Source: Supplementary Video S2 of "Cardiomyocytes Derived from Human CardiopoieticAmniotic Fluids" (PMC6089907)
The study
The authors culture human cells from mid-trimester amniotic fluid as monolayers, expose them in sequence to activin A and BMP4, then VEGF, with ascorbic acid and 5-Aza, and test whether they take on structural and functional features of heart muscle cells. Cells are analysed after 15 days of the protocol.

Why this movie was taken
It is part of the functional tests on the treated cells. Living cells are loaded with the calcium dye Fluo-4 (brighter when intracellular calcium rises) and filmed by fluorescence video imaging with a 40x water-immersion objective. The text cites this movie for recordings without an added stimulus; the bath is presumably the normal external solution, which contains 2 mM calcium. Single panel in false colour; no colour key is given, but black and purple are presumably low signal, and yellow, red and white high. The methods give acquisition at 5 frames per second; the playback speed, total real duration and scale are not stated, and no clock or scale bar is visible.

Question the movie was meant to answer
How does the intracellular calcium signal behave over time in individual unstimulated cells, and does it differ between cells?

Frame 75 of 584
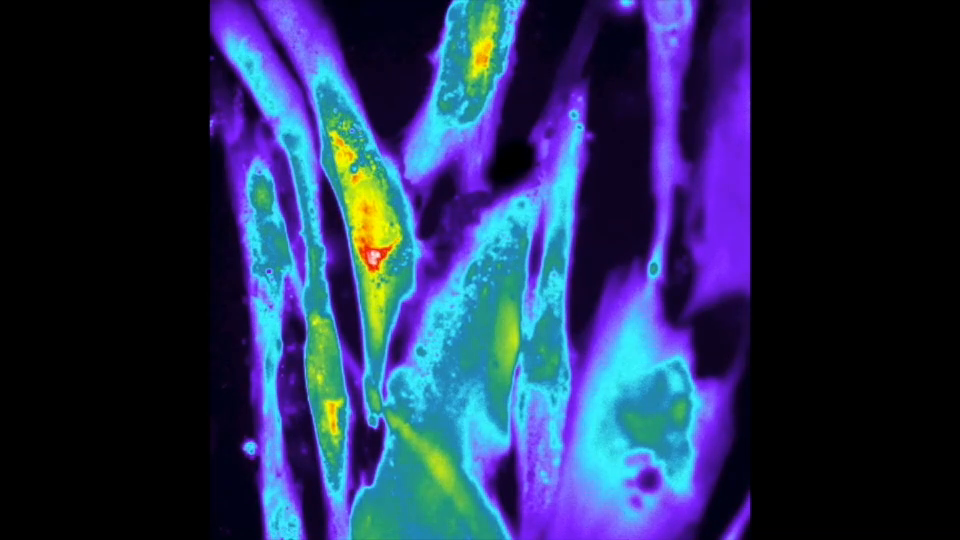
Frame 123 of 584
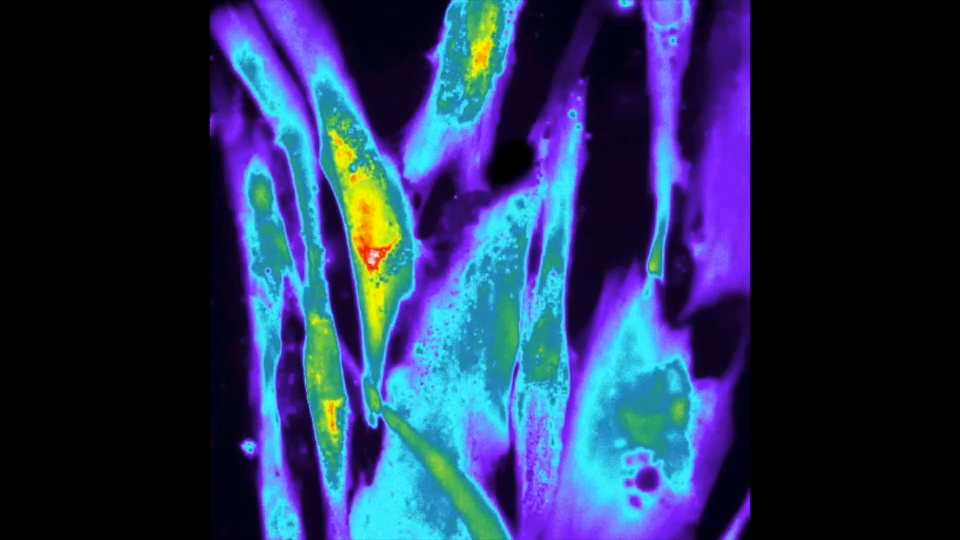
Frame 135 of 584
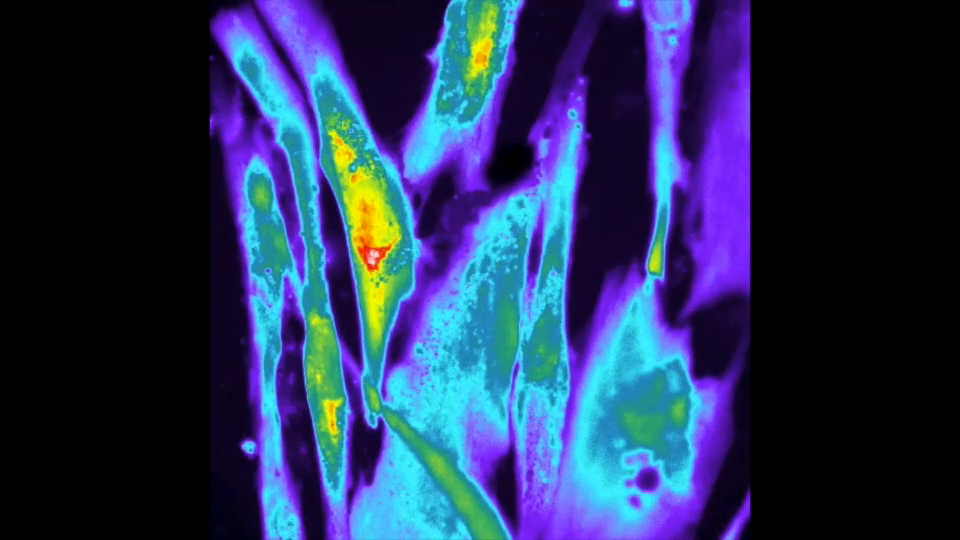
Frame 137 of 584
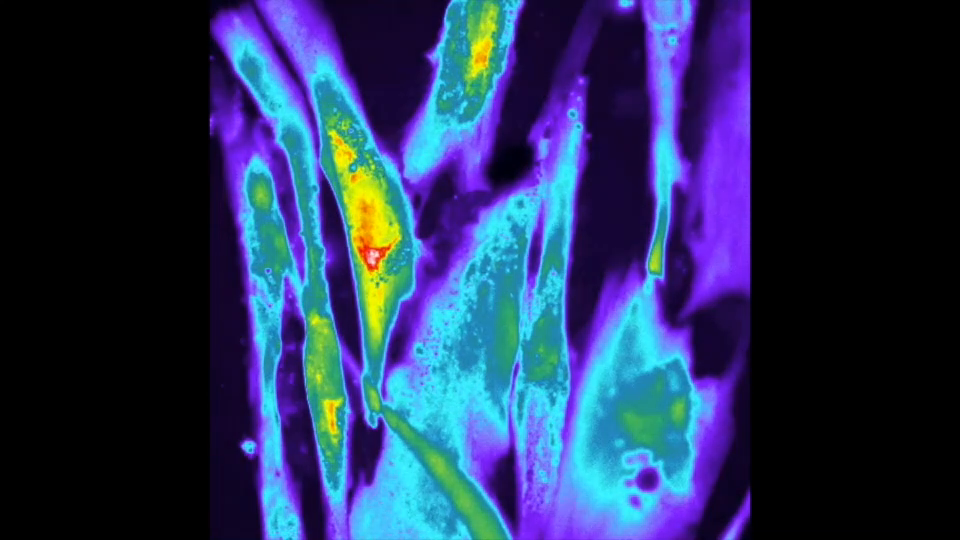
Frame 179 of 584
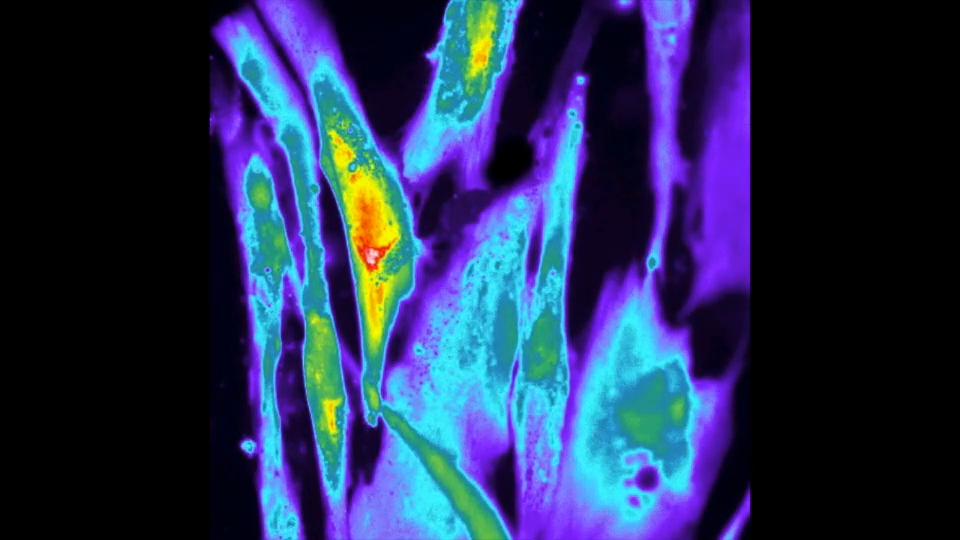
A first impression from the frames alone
Two cells fire a pair of local calcium bursts together across one contact. In the frames, Fluo-4 jumps on both sides of the contact near frame 113 and again near frame 130. The bead at the vacuolated cell's end rises no later than the slender tip each time. The slender cell passes the signal up its process, while the vacuolated cell keeps it mostly local. Established knowledge: gap junctions, released ATP or stretch-activated entry can each link neighbours. Inference: the contact acts as a shared calcium microdomain with one-sided propagation, so the two cells differ in how readily they regenerate the signal. Two repeats make chance unlikely but do not give the direction.

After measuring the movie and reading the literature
Touching cell tips flash calcium, then part
At one contact between two cultured human amniotic-fluid cells, three sudden calcium rises in the tip of one cell were each joined within about one video frame by a rise in the other cell's tip, and later the two tips came apart.

First, the limits. Nothing here tests cause: there are no blockers, dye transfer, force data or faster frames, and the paper's other movie has no calcium signal. By first detectable change, the two tips start in the same frame in 2 of 3 pairs, so my earlier statement that the vacuolated cell leads is narrowed.

The observation itself holds. A slender cell's tip meets the apex of a vacuolated cell. The apex spot jumps at frames 78, 108, 113 and 129 and at no other time. In 3 of 4 cases the slender tip rises within 0-2 frames; after 78 there is only a slow creep. The apex takes its largest step one frame before the process in both large bursts and reaches half-rise about 1.2 frames before the tip. The tip rises more slowly, so part of this lag could be shape and not order. The slender cell carries the rise up its process; the vacuolated cell shows a second spot and a faint body rise. The first reader's "one-sided propagation" is therefore seen, though not absolute.

The pairing is specific to this place. Of 1145 lit points over 90 px away, none matches two jumps. Random placement would do as well in about 0.1-0.5% of trials. Codec key frames, repeated frames and drift do not explain the large bursts, and glow fails because the apex falls while the tip climbs. A thread of the slender cell lying over its neighbour remains possible, although the spike stays with the vacuolated cell after parting.

The tips come apart: withdrawal starts after about frame 135 and the gap opens around 185-215. That is one parting, and no recoil marks the bursts, so a link with tension is inference. Slender-cell rises at 37 and 65 did not cross, but they were small. At the right-hand contact of the same cell, the event at 313 starts in the neighbour's strand, not in the vacuolated cell, and four other sampled contacts gave no pairs. The claim covers one contact only.

"Shared calcium microdomain" stays open: hand-over and a common local trigger are not separated. The paper reports spontaneous waves in about 30% of cells and plots whole-cell traces; its Fig. 3 shows membrane Connexin43 in such cultures. The nearest paper opened describes stress-induced local calcium entry at myofibroblast junctions. What is left is a single, well-timed example in another cell type. The decisive test is fast imaging of many contacts with junction, purinergic and stretch-channel blockers used one at a time.

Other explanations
1. One cell only: V is an overlapping thread of the slender cell. AGAINST: the spike stays with the vacuolated cell after parting, and a spot deeper in that cell rises too. FOR: wide-field image, neck lit as a bridge, and V, neck, T and the deeper spot start together at 113 and 129, as one thread would. About 0.2. 
2. Glow from the bright tip. AGAINST: V makes its main step first and falls while T climbs (frames 129-133). Below 0.03. 
3. Codec. AGAINST: V jumps avoid key frames, and S keeps falling at 129. FOR: compression could shift a small change by a frame, so the lead at 108 is the least secure. About 0.05 for the large bursts; not excluded for the order. 
4. Shared local trigger (released messenger or local pull) acting on both tips at once. FOR: same-frame first onset in 2 of 3; a small nearby blip at frames 118-123. AGAINST: the main step order. About 0.3. A field-wide trigger is rejected: 0 of 1145 distant points match two jumps. 
5. Coincidence. Below 0.02. 
6. One-way junction. The unmatched slender-cell rises (37, 65) were much smaller than the paired ones, so a threshold explains them equally well.

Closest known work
Nearest opened: PMC3653915, which states, citing Follonier 2008, that stress-induced local calcium entry at cell-cell adherens junctions coordinates contacting myofibroblasts. Same: local calcium at a contact. Left as new: a frame-by-frame example in differentiated amniotic-fluid cells, with unequal spread and later parting, n = 1 contact. Follonier 2008 itself was not opened and not returned by search; it may already show such pairs. 
PMC6685976 (opened): traction evokes local Piezo1 calcium flickers at corners and edges of fibroblasts and stem cells. Differs: no neighbour response in the passages read. 
PMC11118126 (opened): airway muscle cells, Piezo1 and alpha-catenin in mechanical communication; the passages concern migration and branching. 
PMC12118625 (abstract): pulling on E-cadherin triggers local flickers. 
PMC5709493 (abstract): gap junctions at the ends of thin extensions. 
PMC3327700 (abstract): model of rectified signalling between vessel cells.

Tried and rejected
Rejected: glow, repeated frames, key frames and drift as causes of the large bursts, coincidence, and a field-wide trigger. 
Went against my reading: same-frame first onset in 2 of 3 pairs; no recoil at the bursts; the jump at 78 has no clear partner; slender-cell rises at 36-37, 65 and 186-188 lack V partners; paired onsets within two frames were found at neither side of four other sampled contacts (hand-placed points, so a weak test). 
Right-hand contact with the same vacuolated cell: a faint rise at 131-132 at the corner (+0.7) and 132-133 in the strand (+0.4), in the dimmest colours and close together, unresolved. At 313-316 the right cell's strand rises first and the corner barely changes (2.88 to 3.16), so that event is not led by the vacuolated cell. I therefore dropped the claim that this cell ignites its neighbours generally. 
The edge finder failed on frames 1 and 30. Thresholded cell area is confounded by brightness, so no contraction claim.

